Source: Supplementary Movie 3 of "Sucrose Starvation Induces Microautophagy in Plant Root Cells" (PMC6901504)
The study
The authors starve Arabidopsis root cells and tobacco BY-2 cells of sucrose, usually with E-64d, an inhibitor of papain-family proteases. Earlier work showed that this treatment leads to accumulation of vesicles stained by the membrane dye FM4-64 ("E-64d vesicles"). They study where these vesicles come from and whether autophagy genes are involved.

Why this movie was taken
It records E-64d vesicles in living root cells of Arabidopsis seedlings expressing Venus-VAM3 (green), a syntaxin marker of the tonoplast (vacuolar membrane), occasionally also on prevacuolar compartments/late endosomes. Magenta is FM4-64. In this type of experiment the dye was loaded and washed out beforehand so that it marked the tonoplast, then seedlings were moved to sucrose-free medium with 5 µM E-64d. The time since treatment is not stated for this movie. Single merged confocal view, played at real speed; printed clock 0.0 to 5.0 s, 26 frames, so about 0.2 s apart. Scale bar 5 µm.

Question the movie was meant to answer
How do the FM4-64-labelled vesicles and aggregates behave over a few seconds, and where are they relative to the tonoplast?

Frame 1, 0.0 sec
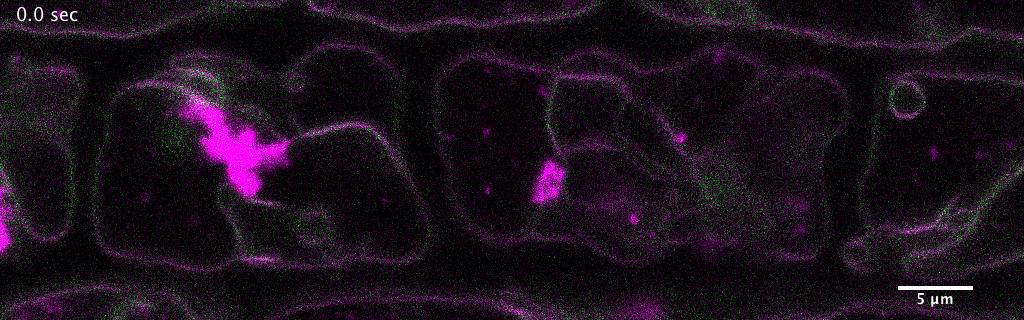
These root cells are dominated by vacuoles, acidic compartments where proteases break down cargo brought by endosomes and by autophagy. Each vacuole is bounded by the tonoplast, where VAM3, a syntaxin, helps incoming membranes fuse. Sucrose starvation pushes plant cells to recycle their own contents, and E-64d blocks the papain-family proteases that help finish the job, so undegraded material can build up. The experiment asks where the FM4-64-stained membrane that accumulates resides, and whether it is free or tethered.

The tonoplasts are intact: Venus-VAM3 and FM4-64 run together as thin outlines around large, dark lumens, with internal folds or partitions and a few small rings that could be small vacuoles or tonoplast bulbs. The cell edges lack a distinct FM4-64 outline, consistent with dye having moved inward from the plasma membrane.

Accumulation is already advanced. One cell holds a branched aggregate several micrometres across where tonoplast sheets converge; its neighbour has a compact one against an internal tonoplast, and small puncta lie within the lumen outline. The aggregates are rich in FM4-64 with little visible VAM3, so they are probably not simply folded tonoplast, although Venus could be lost or dimmed inside the acidic lumen. One optical section cannot yet separate lumen from adjoining cytoplasm; motion may help.

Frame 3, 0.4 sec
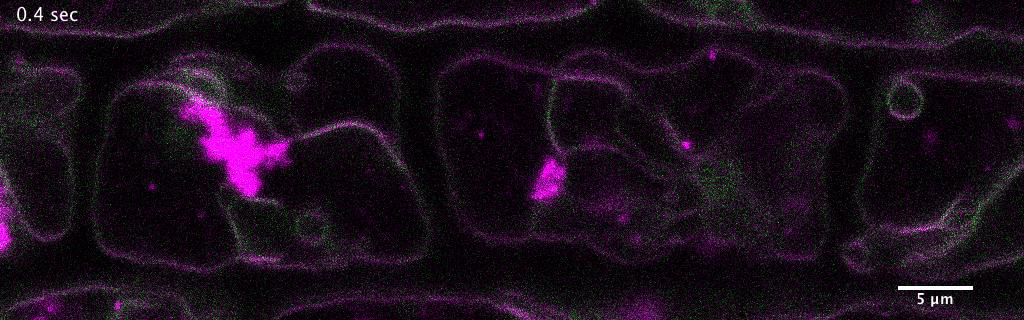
Small FM4-64 bodies are moving freely in the vacuoles while the large aggregates stay put. In the dark lumen of the cell with the compact aggregate, one punctum shifts slightly and another drops out of view. Beyond that aggregate, a punctum moves roughly 0.7 µm in 0.4 s, then fades. Such short steps, with no shared direction and with puncta entering and leaving focus, fit sub-micrometre particles diffusing in watery vacuolar sap. Transport along actin should give longer, directed runs, though three time points cannot exclude it and identities between frames are uncertain. This favours a luminal position for at least these puncta.

A punctum beside an internal tonoplast fold moves about half a micrometre, then barely shifts, so it may be lightly held there or simply nearby. Both large aggregates keep their shape and their contact with the tonoplast. Diffusion slows with size, so their stillness alone does not prove tethering.

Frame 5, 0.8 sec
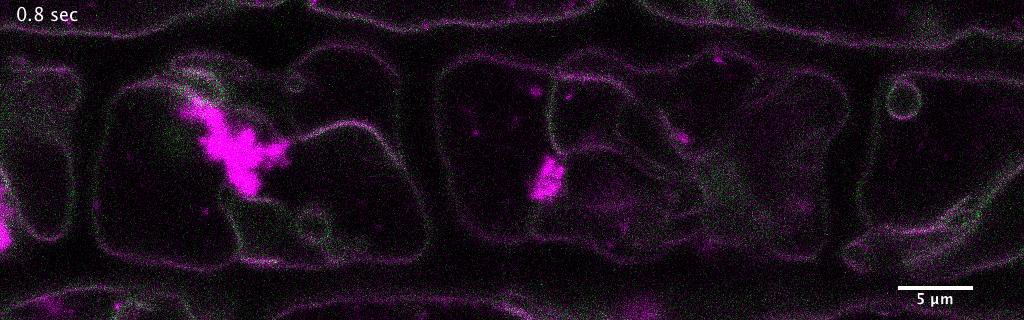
FM4-64 bodies keep wandering by small, undirected steps in the spaces enclosed by tonoplast, on both sides of one internal partition. In the cell with the compact aggregate, two puncta sharpen into view either side of the Venus-VAM3-labelled sheet. Fainter spots were already present on each side, so nothing here suggests a punctum crossed it. If both dark spaces are lumen, as their clear sap-like interiors suggest, the bodies occupy more than one vacuolar lobe or compartment.

Mobility varies. One luminal punctum shifts only about 0.2 µm per frame, while others in the neighbouring cell move up to half a micrometre or disappear from focus. The punctum beside the tonoplast fold dims, then brightens again about half a micrometre from its earlier position. That fits loose confinement near the membrane, though it could be a different body. Another stays close to the outer tonoplast, on a side that is unresolved. Both large aggregates remain in place.

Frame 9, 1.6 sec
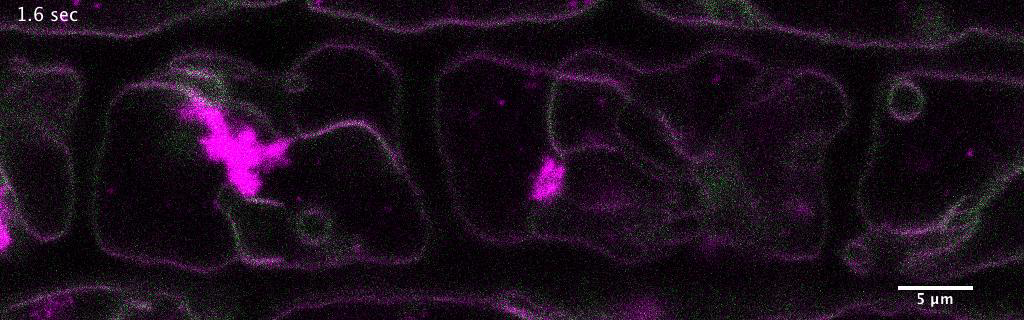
A small FM4-64 body now leaves the outer tonoplast after staying against it for more than a second, so contact with the vacuolar membrane can slow these bodies without capturing them for good. Until 1.2 s it shifts only about 0.2–0.3 µm per 0.2 s, roughly half the step of bodies in open sap. At 1.4 s it has come off by about 0.4 µm toward the vacuole interior, and by 1.6 s it is gone from that spot. Leaving on that side makes a luminal position likely for this one. A weak bond or crowding near the membrane could both explain the pause.

The punctum beside the tonoplast fold blurs from 1.0 s and is then lost, which weakens my earlier suggestion of confinement there. A third, low in the cell with the compact aggregate, moves roughly 1 µm over 0.6 s in uneven steps before disappearing, still within the range of diffusion.

A bright punctum shows up in the clear vacuole of the next cell. Arrival from another depth is more likely than formation within 0.2 s. Both aggregates keep their outlines and tonoplast contacts.

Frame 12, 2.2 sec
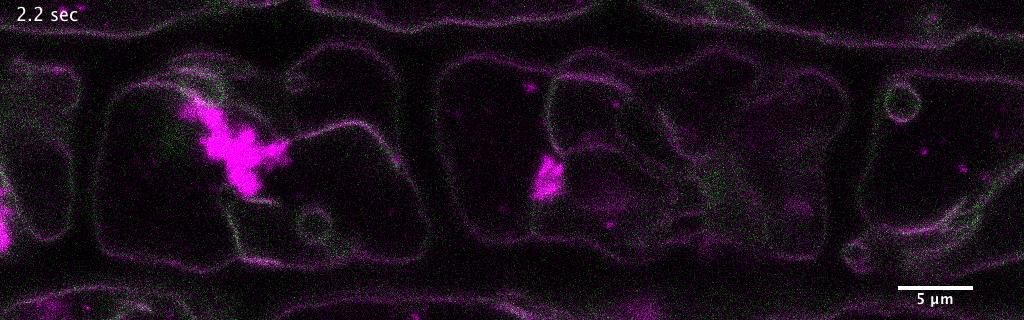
The small FM4-64 bodies keep diffusing through the vacuolar sap without visibly crossing any tonoplast. In the open lumen of the cell with the compact aggregate, one punctum steps about 0.5 µm in 0.2 s and is then lost from focus. Across the Venus-VAM3-labelled partition, a body stays inside its small lobe, barely shifting before a last step of under 1 µm. Steps of that size are about what thermal motion would give a sub-micrometre particle in a water-like fluid, so no motor is needed.

A faint spot touches the partition at 2.0 s but is no longer there at 2.2 s. That looks like a passing encounter rather than docking or fusion, and it may be only overlap in depth. Another body, over 1 µm from the nearest tonoplast in this section, hovers within roughly 0.3 µm while its brightness varies. It could be a larger, slower body, or one lightly held by membrane just above or below the section.

A punctum appears in the lower lobe, and the clear vacuole of the next cell now shows at least two, probably arrivals from other depths. Both aggregates hold their positions.

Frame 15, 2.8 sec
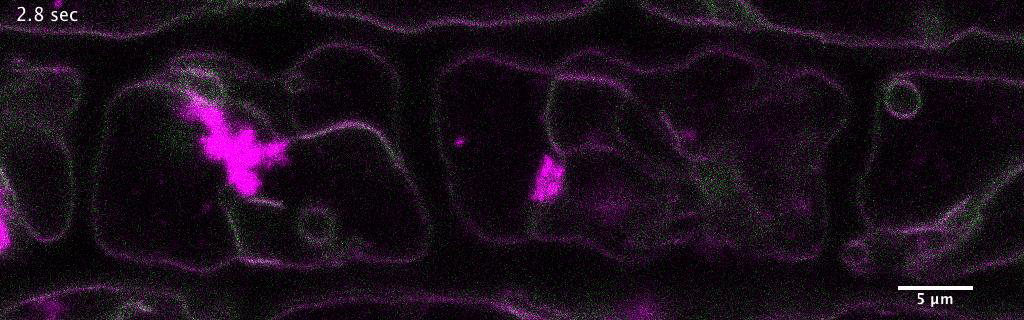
The small FM4-64 bodies keep wandering in the vacuolar sap, while both aggregates now look attached. In the lumen beside the compact aggregate, a faint body moves about 0.9 µm, barely shifts, then steps 1 µm as it sharpens into focus. If this is one particle, its net 2 µm in 0.6 s is still plausible for diffusion. In the small lobe across the partition, another body moves 0.8 µm, partly reverses, then disappears without visibly crossing the tonoplast. The puncta in the next cell also fade from the section.

A free mass as large as the compact aggregate should drift 1–2 µm and turn noticeably in 2.8 s if the sap is water-like, and even the branched one should drift somewhat under 1 µm. The compact aggregate stays within about 0.2 µm and turns only a few degrees; the branched one moves less than 0.1 µm. Both are therefore probably held, though to what is unresolved.

FM4-64 bodies come into focus at the tonoplast fold at 2.4 and 2.8 s, so that site is revisited, or one body bobs there in depth. Faint signal recurs against the partition, so the encounter I called passing may last longer, or involve different bodies.

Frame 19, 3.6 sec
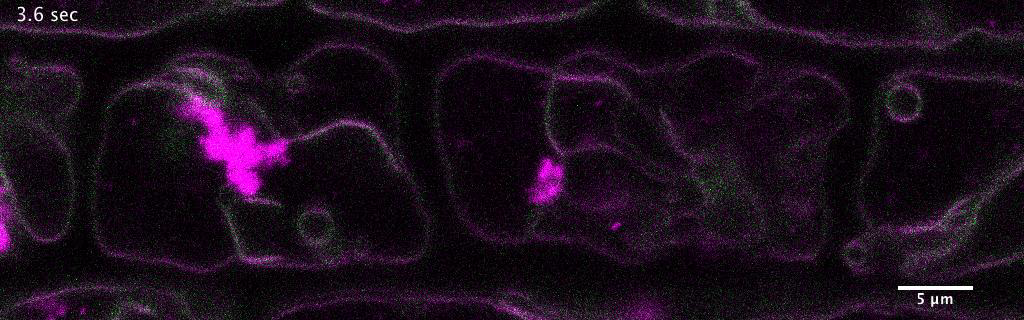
Contact between a small FM4-64 body and the tonoplast looks reversible. A faint punctum stays against the Venus-VAM3-labelled partition until 3.2 s, steps about half a micrometre away into the adjoining lumen at 3.4 s, then is lost from that spot. If this is one body, the contact lasted at least 0.4 s, so my "passing encounter" was probably too brief, but it did not end in visible fusion or crossing.

Elsewhere, the bodies still wander through the sap. The bright punctum in the open lumen moves roughly 0.6 µm and fades; another takes a similar step. Across the partition, one sharpens while shifting about 0.4 µm in the upper lobe, and another appears in the lower lobe, probably from a different depth.

The compact aggregate keeps its position and orientation, further favouring attachment. Its edge becomes slightly notched and a small spot appears briefly beside it, so it may be a cluster of smaller bodies, though a slight tilt or focus change could look similar.

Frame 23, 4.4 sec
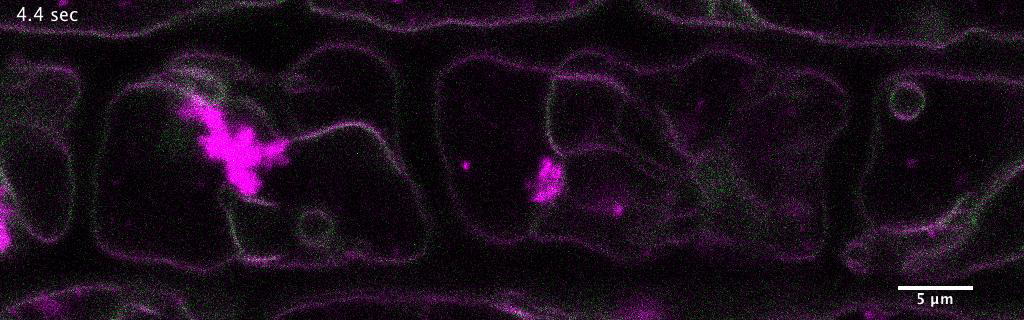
The small FM4-64 bodies go on diffusing within separate vacuolar spaces, and one can now be followed long enough to show how uneven that motion is. In the open lumen beside the compact aggregate, a faint body sharpens into focus at 4.0 s, shifts about 0.5 µm, then steps roughly 1.5 µm in a new direction by 4.4 s. That is a long step, but still plausible for a sub-micrometre particle in watery sap, and the change in direction argues against steady motor transport.

In the lower lobe, another body takes steps of about 0.2 to 0.9 µm, reverses course and brightens, ending only about 1 µm from its start. A third, in the upper lobe, moves then leaves the section. None visibly crosses the Venus-VAM3-labelled tonoplast.

The compact aggregate still holds its place and orientation, strengthening the case for attachment. Its notch persists and a small side spot reappears, compatible with clustered bodies, but no vesicle is clearly seen joining or leaving.

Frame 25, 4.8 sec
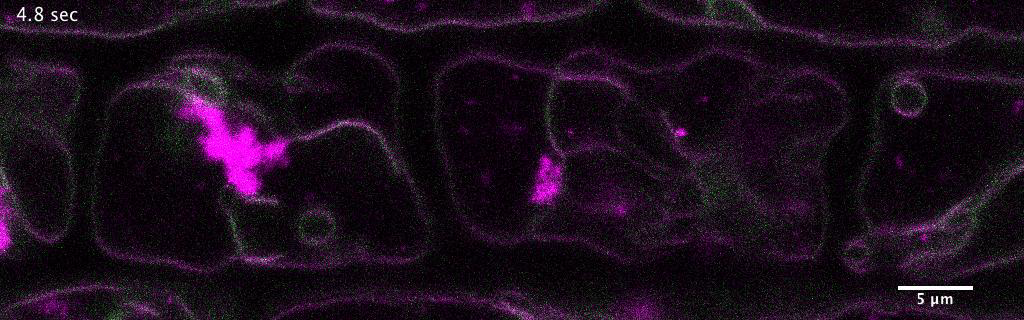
Diffusion in the vacuolar sap still accounts for most of what moves. In the open lumen, the body followed earlier steps about 1 µm, then roughly 0.6 µm further toward the compact aggregate, dimming as it leaves focus; it does not visibly join the aggregate. In the next cell's vacuole, another takes steps of about 0.4 and 0.6 µm and turns between them.

Mobility varies again. The lower-lobe body, which reversed course earlier, now shifts less than 0.2 µm per frame and dims, so it may be transiently held on a tonoplast just outside the section, or be moving mainly in depth. A punctum sharpens brightly against the tonoplast fold at 4.6 s and shifts only about 0.3 µm by 4.8 s. Bodies sat at this same fold early on and came into focus there again at 2.4 and 2.8 s. The repeated use of one place makes brief retention, perhaps in a pocket of the folded membrane, more likely than chance, though these may be different bodies.

The compact aggregate stays put, but its side spot is gone, so that spot was probably a passing body or a part slipping out of focus. The VAM3-ringed bulbs move only about 0.3 µm or less and look empty of FM4-64 bodies.

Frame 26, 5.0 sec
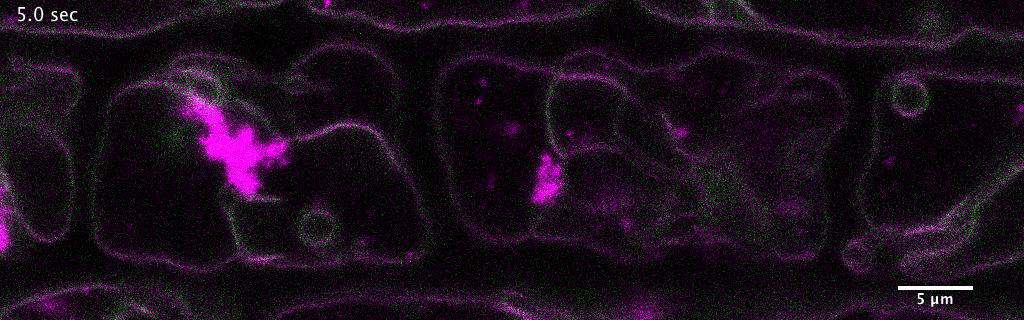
The small FM4-64 bodies are still diffusing through the sap, and one I thought might be held is moving again. The lower-lobe body, nearly still at 4.8 s, appears about 0.9 µm away; if it is the same one, any hold was brief, or it had been moving in depth. In the open lumen, two puncta sharpen close together, probably brought into focus from nearby, while the upper-lobe body shifts only about 0.1 µm. The punctum at the tonoplast fold dims but moves less than 0.1 µm. Having now stayed within about 0.4 µm since 4.6 s, it is slower than most free bodies, which favours brief retention there without proving a bond.

The compact aggregate keeps its position and notch, with at most a slight tilt. Over five seconds, then, small bodies roam spaces bounded by Venus-VAM3, pausing at the tonoplast at times, without visibly crossing it or joining an aggregate, while large aggregates stay beside it. This fits mostly luminal membrane that starved, protease-inhibited vacuoles have failed to degrade. Whether autophagy or endocytosis delivered it, and what holds the aggregates, cannot be read from this movie.

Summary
Plant vacuoles digest membrane delivered by endosomes and autophagy. With papain-family proteases blocked by E-64d during sucrose starvation, that membrane can persist. From 0.0 s, these root cells already hold the backlog: small FM4-64 bodies and aggregates micrometres across, inside or against vacuoles outlined by Venus-VAM3.

Throughout 0.0–5.0 s, most small bodies wander through the dark sap in short, uneven steps (mostly about 0.2–1 µm per 0.2 s), change direction and slip in and out of the section. Thermal diffusion of sub-micrometre particles in watery sap explains this without motors. Some pause at the tonoplast. One stays against the outer tonoplast until 1.2 s, moving about half as far per step as free bodies, then comes off toward the vacuole interior by 1.4 s. A tonoplast fold holds a body early on and again at 2.4, 2.8 and 4.6–5.0 s, and a fainter one apparently leaves the partition between 3.2 and 3.4 s. No body visibly crossed the tonoplast, fused with it or joined an aggregate.

The aggregates stayed beside the tonoplast, the compact one within about 0.2 µm and the branched one within about 0.1 µm, far less than free diffusion should allow. The compact one's outline became notched from about 3.6 s, suggesting an attached cluster of smaller bodies. Formation and delivery happened before the recording.

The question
The movie answers this partly: well for motion, less completely for location. Small FM4-64 bodies move rapidly and without shared direction, with pauses near membrane, whereas aggregates hardly move. Most small bodies lie within spaces enclosed by Venus-VAM3-labelled tonoplast, on both sides of the partition in the compact-aggregate cell and in the next cell's clear vacuole (0.8, 2.2, 4.4 and 5.0 s). Free wandering in these clear spaces makes the vacuolar lumen the best reading. The aggregates touch the tonoplast at 0.0 s and still do at 5.0 s, but one optical section cannot show whether they are wholly luminal or how they are held. Identities between frames are uncertain, and without an untreated control the movie cannot link the bodies to E-64d.

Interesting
1. Both aggregates stay at the tonoplast while small bodies roam. They are probably tethered or wedged, perhaps where vacuolar lobes meet. I am fairly confident: free masses of these sizes should drift about 1–2 µm in five seconds in water-like sap, and in the study's companion movies aggregates do move in open lumen (about 1 µm in 3.8 s in atg7-2). Longer three-dimensional imaging, or pulling with optical tweezers, would test this; the compact one's changing notch could be checked for rearranging subunits by fast volume imaging or electron tomography.

2. The aggregates are rich in FM4-64 but show little Venus-VAM3. They may derive from membrane with little VAM3, or Venus may have been quenched or degraded in acidic lumen, or be swamped by bright dye. Confidence in the cause is low. An acid-stable fluorophore on VAM3, neutralising the vacuole, single-channel quantification and immunogold labelling would separate these.

3. VAM3-ringed bulbs persist and look empty of FM4-64 bodies. In other Arabidopsis work, bulbs are multilayered folds continuous with the main tonoplast and can enclose cytoplasm [PMC4411111], which would explain why luminal bodies are absent; separate small vacuoles that received no such cargo are the alternative. Confidence is low, as they are seen in one plane. Three-dimensional reconstruction, a cytosolic marker, and photobleaching of a luminal dye would separate these.

